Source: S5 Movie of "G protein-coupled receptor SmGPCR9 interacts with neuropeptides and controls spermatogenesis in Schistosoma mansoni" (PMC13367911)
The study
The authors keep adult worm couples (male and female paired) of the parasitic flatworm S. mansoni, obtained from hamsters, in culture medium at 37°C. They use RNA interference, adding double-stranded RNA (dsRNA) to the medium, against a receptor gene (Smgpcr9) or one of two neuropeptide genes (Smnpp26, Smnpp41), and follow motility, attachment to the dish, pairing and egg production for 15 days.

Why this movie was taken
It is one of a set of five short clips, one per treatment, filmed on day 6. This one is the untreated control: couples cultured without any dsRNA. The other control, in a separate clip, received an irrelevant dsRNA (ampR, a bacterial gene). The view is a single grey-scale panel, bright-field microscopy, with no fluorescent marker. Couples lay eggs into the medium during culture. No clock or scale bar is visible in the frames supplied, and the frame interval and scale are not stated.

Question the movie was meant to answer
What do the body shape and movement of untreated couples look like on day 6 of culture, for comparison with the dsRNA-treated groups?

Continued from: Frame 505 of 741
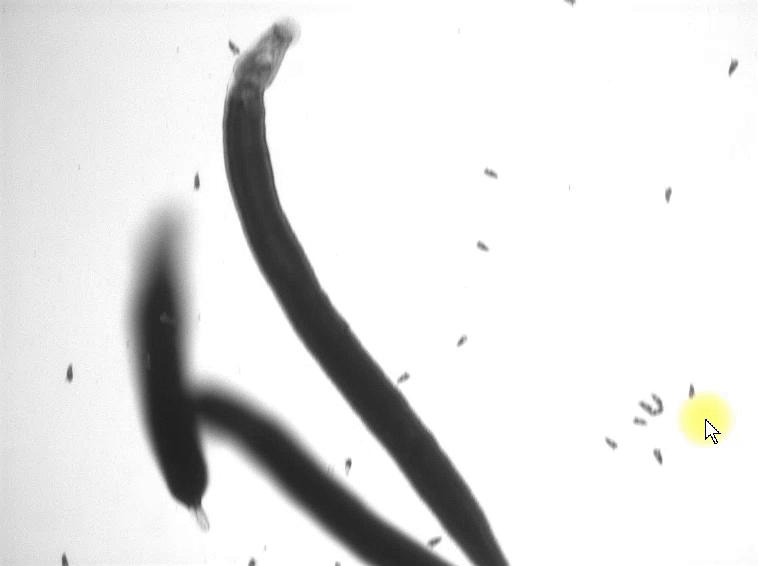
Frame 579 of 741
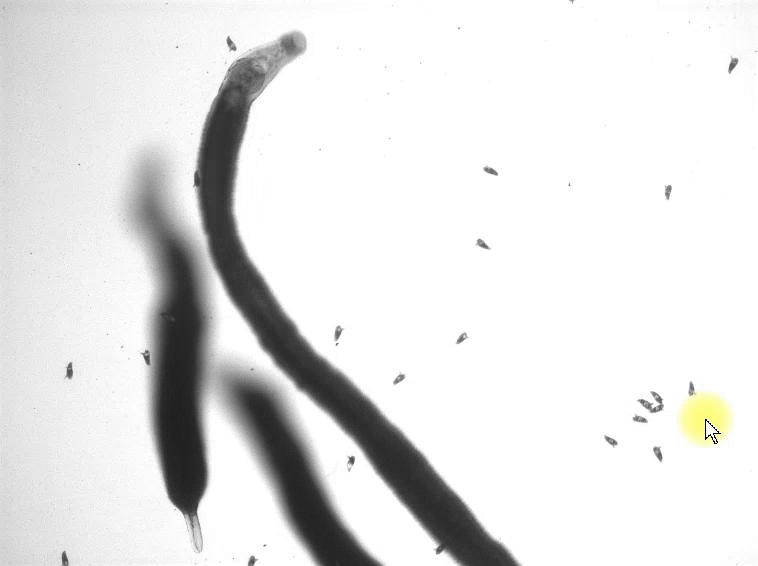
Three control worms now move independently, each steering a flexible end apart from its trunk. The crossing worm thins its raised end into a stalk, reaches toward the tubercled worm, draws back, then sweeps widely the other way before returning. Its rounded, pale tip and search-like sweep fit a forebody with an oral sucker, while its thin hind tip stays almost in place.

The tubercled worm stretches its forebody by about two egg lengths while its ventral sucker region draws back. It then quickly shortens and tilts the forebody as its trunk narrows and bows sideways by about two egg lengths, probably through uneven longitudinal shortening. Its trunk covers one egg and uncovers another, which is not new laying.

The long worm swings away from it, then withdraws its blurred end from the crossing worm. It moves against that worm's shift, which weakens passive carrying. Pairing cannot be judged.

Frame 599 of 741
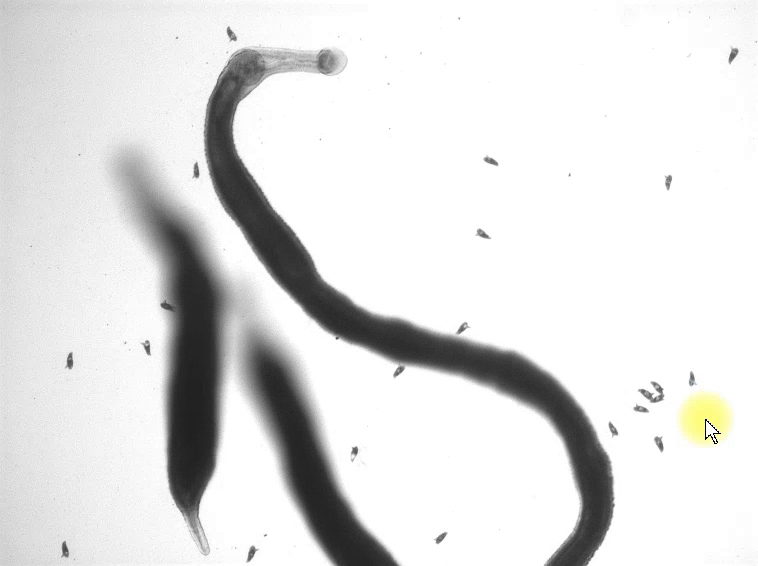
The tubercled worm bends its long trunk into an S while aiming and stretching its forebody. Measured against the eggs, its ventral sucker region stays almost fixed, so that sucker is probably anchoring the front. The forebody first tilts around this base, then lengthens by about two egg lengths into a stalk, probably as circular fibres squeeze it and its longitudinal fibres relax.

The trunk swings quickly early on, then settles. Longitudinal fibres probably shorten on opposite flanks at successive levels, giving the two opposed curves. A shoulder forms near the first bend but keeps roughly its distance from the ventral sucker, so this is local bending and not a travelling wave. The trunk blurs as it sweeps over an egg, which ends up undisturbed on the other side, so this stretch was probably lifted off the dish.

The crossing worm sweeps its raised forebody away, uncovering an egg. The long worm extends its blurred end by a few egg lengths into the gap. Pairing cannot be judged.

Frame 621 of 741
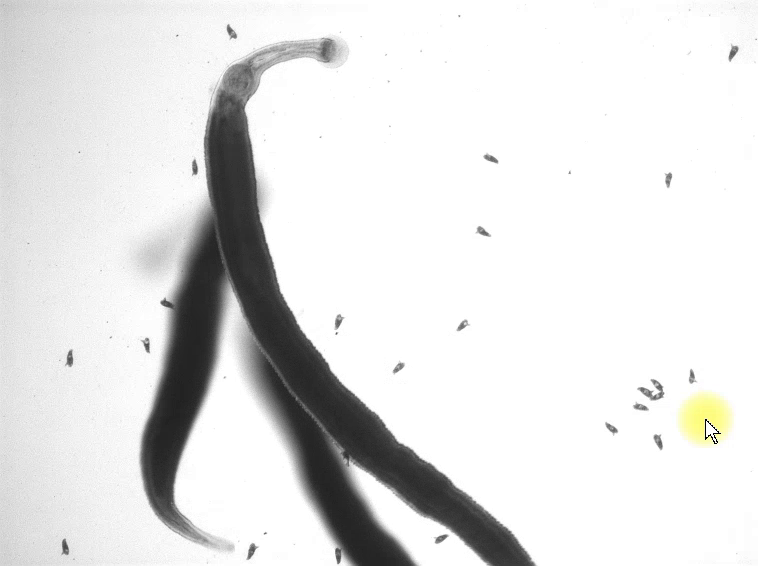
The tubercled worm undoes its S and settles into one gentle arc. Its trunk swings steadily toward the other two worms, slowing late, and becomes clearly broader behind the ventral sucker, so longitudinal fibres probably shorten the trunk while the earlier opposed bends relax. The trunk passes over two eggs without moving them. Late on, its tubercles sharpen and its flank nudges another egg by about half an egg length, so the trunk has probably come down to the dish, supporting the earlier lifting idea. The egg exposed on its far side was merely uncovered.

The oral sucker now stays nearly in place while the ventral sucker draws back by roughly an egg length, so anchorage may have passed to the oral sucker.

The crossing worm stretches its raised forebody, then folds it back across the tubercled worm's line, while its thin hind end lengthens and curls. The long worm shifts only slightly. A pale lengthwise edge on the tubercled worm may be a canal fold, but pairing remains unclear.

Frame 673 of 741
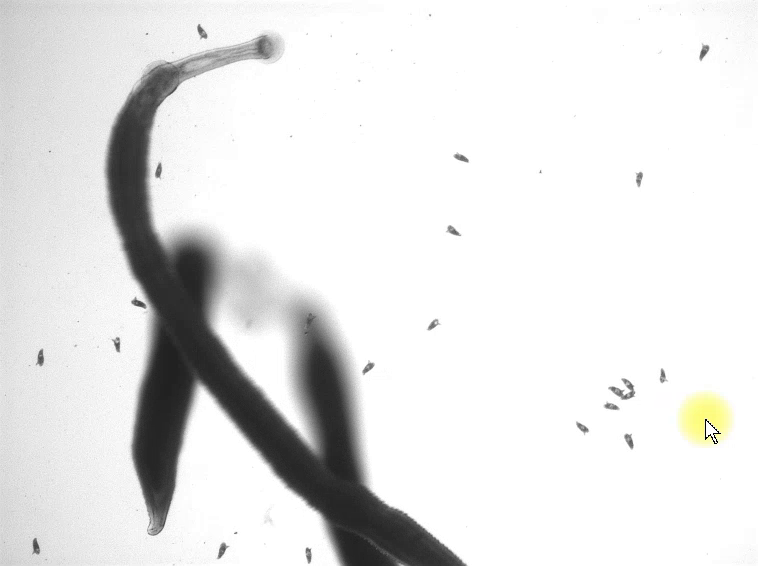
The tubercled worm moves its oral sucker in one step, then stretches away from it. Relative to the eggs, that sucker stays put while a constriction forms behind the ventral sucker and the forebody folds almost at a right angle. It then moves about two egg lengths toward the body and stays put again as the ventral sucker draws back by a similar distance. Hold, release and hold strengthen the idea of repeated oral sucker grip. While the constriction lasts, a small pale projection shows just behind the ventral sucker, where the canal begins; it could be the free edge of a canal fold or the front end of a held female.

His trunk then narrows and bows sideways by four to five egg lengths, probably as circular fibres squeeze and one flank shortens. Its margin blurs while the eggs stay sharp, so it has probably lifted off the dish again; an egg the flank tips and then crosses ends only about half an egg length from where it lay.

The crossing worm retracts its thin hind end into a blunt cone and sweeps its raised forebody to the tubercled worm's other side. The long worm's raised end swings the same way, so a pale blur between them could belong to either. Pairing remains unclear.

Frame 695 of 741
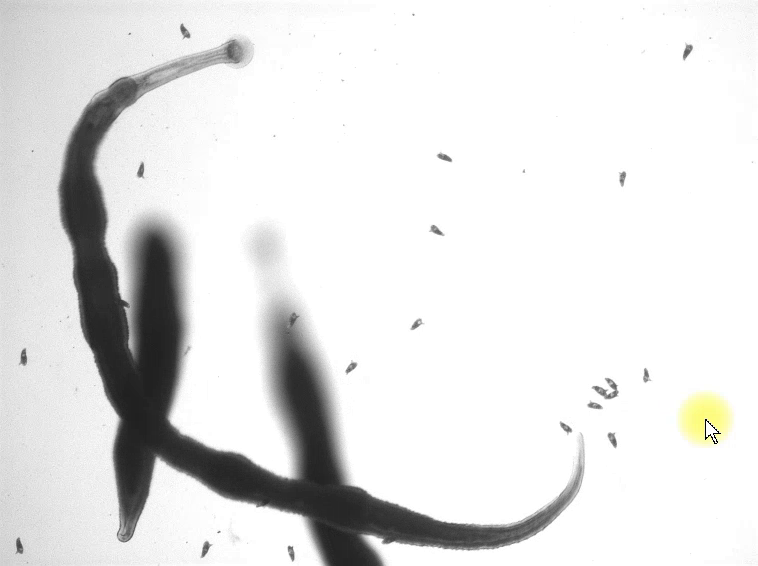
The tubercled worm sweeps its hind body into a hook, then lowers itself and forms new trunk contractions. Its pale, tapered tail enters blurred, swings quickly toward the egg cluster, then sharpens and slows, probably as it settles on the dish. Longitudinal fibres shortening along the inner flank could produce this curl. Bulges and constrictions then deepen along a trunk that had been nearly even, probably because circular fibres squeeze some stretches. One rear bulge edges headward late, perhaps starting another wave. An egg beside the trunk is probably dragged by more than an egg length, supporting contact with the dish.

Its oral sucker steps bodyward by about an egg length, then holds while the ventral sucker draws back, repeating the earlier hold-and-release pattern.

The pale blur between the other worms resolves into two forebodies: the crossing worm's, which swings or folds out of sight as it straightens, and the long worm's, which stays extended. Lengthwise lines near the tubercled worm's tail may be canal folds, but pairing remains unclear.

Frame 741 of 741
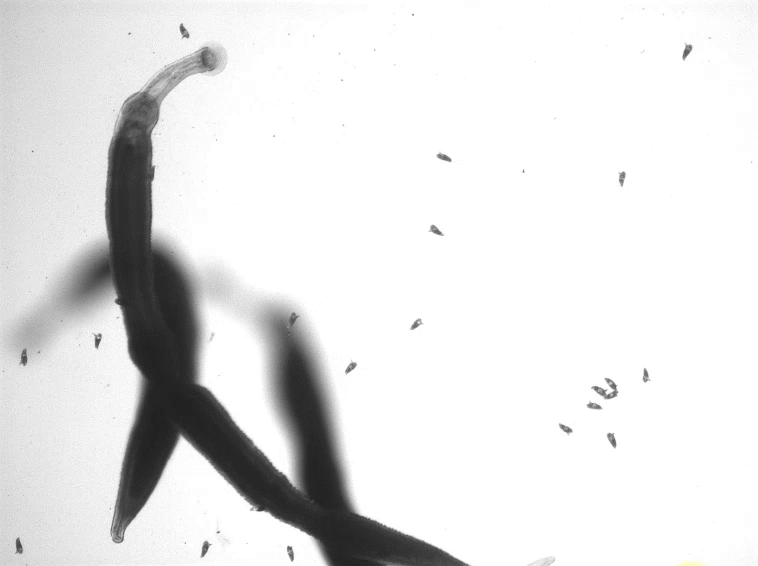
The tubercled worm sends another contraction headward while repeating its sucker cycle. Relative to the stationary eggs, its rear bulge moves headward by several egg lengths, while the bulges along its front trunk merge into a thicker, nearly even cylinder. This supports the wave suggested last time; longitudinal fibres probably shorten each segment as circular fibres ahead relax. A sharp kink remains where it crosses its neighbour.

Its oral sucker holds as the forebody folds at the ventral sucker, steps bodyward by slightly less than an egg length as the forebody shortens, holds again, then takes a similar step. Its tail uncurls, recurls and swings away from the egg cluster.

The crossing worm's raised forebody reappears beyond the tubercled worm and stretches out, so it had folded out of sight. The long worm bends its forebody sharply toward these two.

Pale lines in the tubercled worm's trunk may be canal folds, but pairing remains unclear. The baseline is thus varied, unsynchronised movement with repeated probable sucker grip; pairing was clear only in the first male, and no egg was seen being laid.

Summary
Adult *S. mansoni* move by coordinating body-wall muscle with two suckers. Longitudinal fibres probably shorten and bend segments, circular fibres probably thin them, and the suckers probably provide temporary anchors. Frame numbers serve as times because no interval is given. From frames 1 to 339, a male visibly joined to a looped female sends four headward contraction waves along his trunk (about 1–37, 79–117, 147–227 and 227–311). His forebody repeatedly stretches from a nearly fixed oral sucker, which then lets go and recoils (from about 17, 103, 209, 259 and 313). He gains no ground: by 331 the body from loop to ventral sucker has shifted about eleven egg lengths backward and sideways. The lower neighbour stays nearly still. The view then moves to other worms, which steer and sweep their forebodies, some raised off the dish (339–579). From 579 to 741, a tubercled worm bends into an S, straightens, hooks its tail, starts another headward contraction and repeatedly holds and steps its oral sucker. The worms are not visibly synchronised. Scattered eggs show earlier laying.

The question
Partly answered. On day 6, untreated worms have long, smoothly bending trunks, tapered hind ends and flexible, translucent forebodies (frames 1, 579, 741). They produce local bulges, repeated travelling contractions, bends and forebody sweeps (1–339, 579–741), although a nearly still worm is also normal here (1–339). Holding and release strongly suggest oral sucker grip (1–331, 621–741), but contact with the dish is never seen directly. Pairing is clear only in the first male (1 to about 335, before the view leaves the female's loop). The companion ampR clip shows similarly long, extended worms, whereas the Smnpp26 clip shows curled and coiled ones, so extended posture is the clearest baseline feature. Speeds and rates cannot be given without time and scale, and this clip alone cannot show any RNAi effect.

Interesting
Headward trunk waves go with retreat (1–331). Fly larvae crawl forward with tail-to-head waves (PMC3156121), so this male moves the opposite way, perhaps because thickened segments grip while thin ones slide, or because the oral sucker tethers him. Confidence in the pattern is moderate, in its cause low. Track trunk markers and sucker contact from below in fixed, calibrated views.

Trunk waves and sucker release are only loosely coupled. Each of the four waves has a release, but it comes when the front is anywhere from about ten egg lengths behind the ventral sucker (17) to already there (313), and one release (259) has no arriving wave. Separate but interacting neural rhythms are possible; confidence is low. Time many cycles, then silence the receptor or neuropeptide genes. The tubercled worm also steps its oral sucker bodyward (637–741), so backing up may be common on plastic.

The female's loop stays outside the canal through the male's waves, yet the pair remains joined (1 to about 335). Local holding by his canal may suffice, or the loop may signal a loosening pair; in other work, a female bulging from the canal while still paired showed nerve-cord kinase activation like that seen in separated worms (PMC3542114). A female's front end also sticks out of a male in the ampR clip, so partial protrusion occurs in controls. Confidence is high that they stayed joined over this span, low for either explanation. Follow loops for days, scoring separation and eggs, with differently labelled partners.

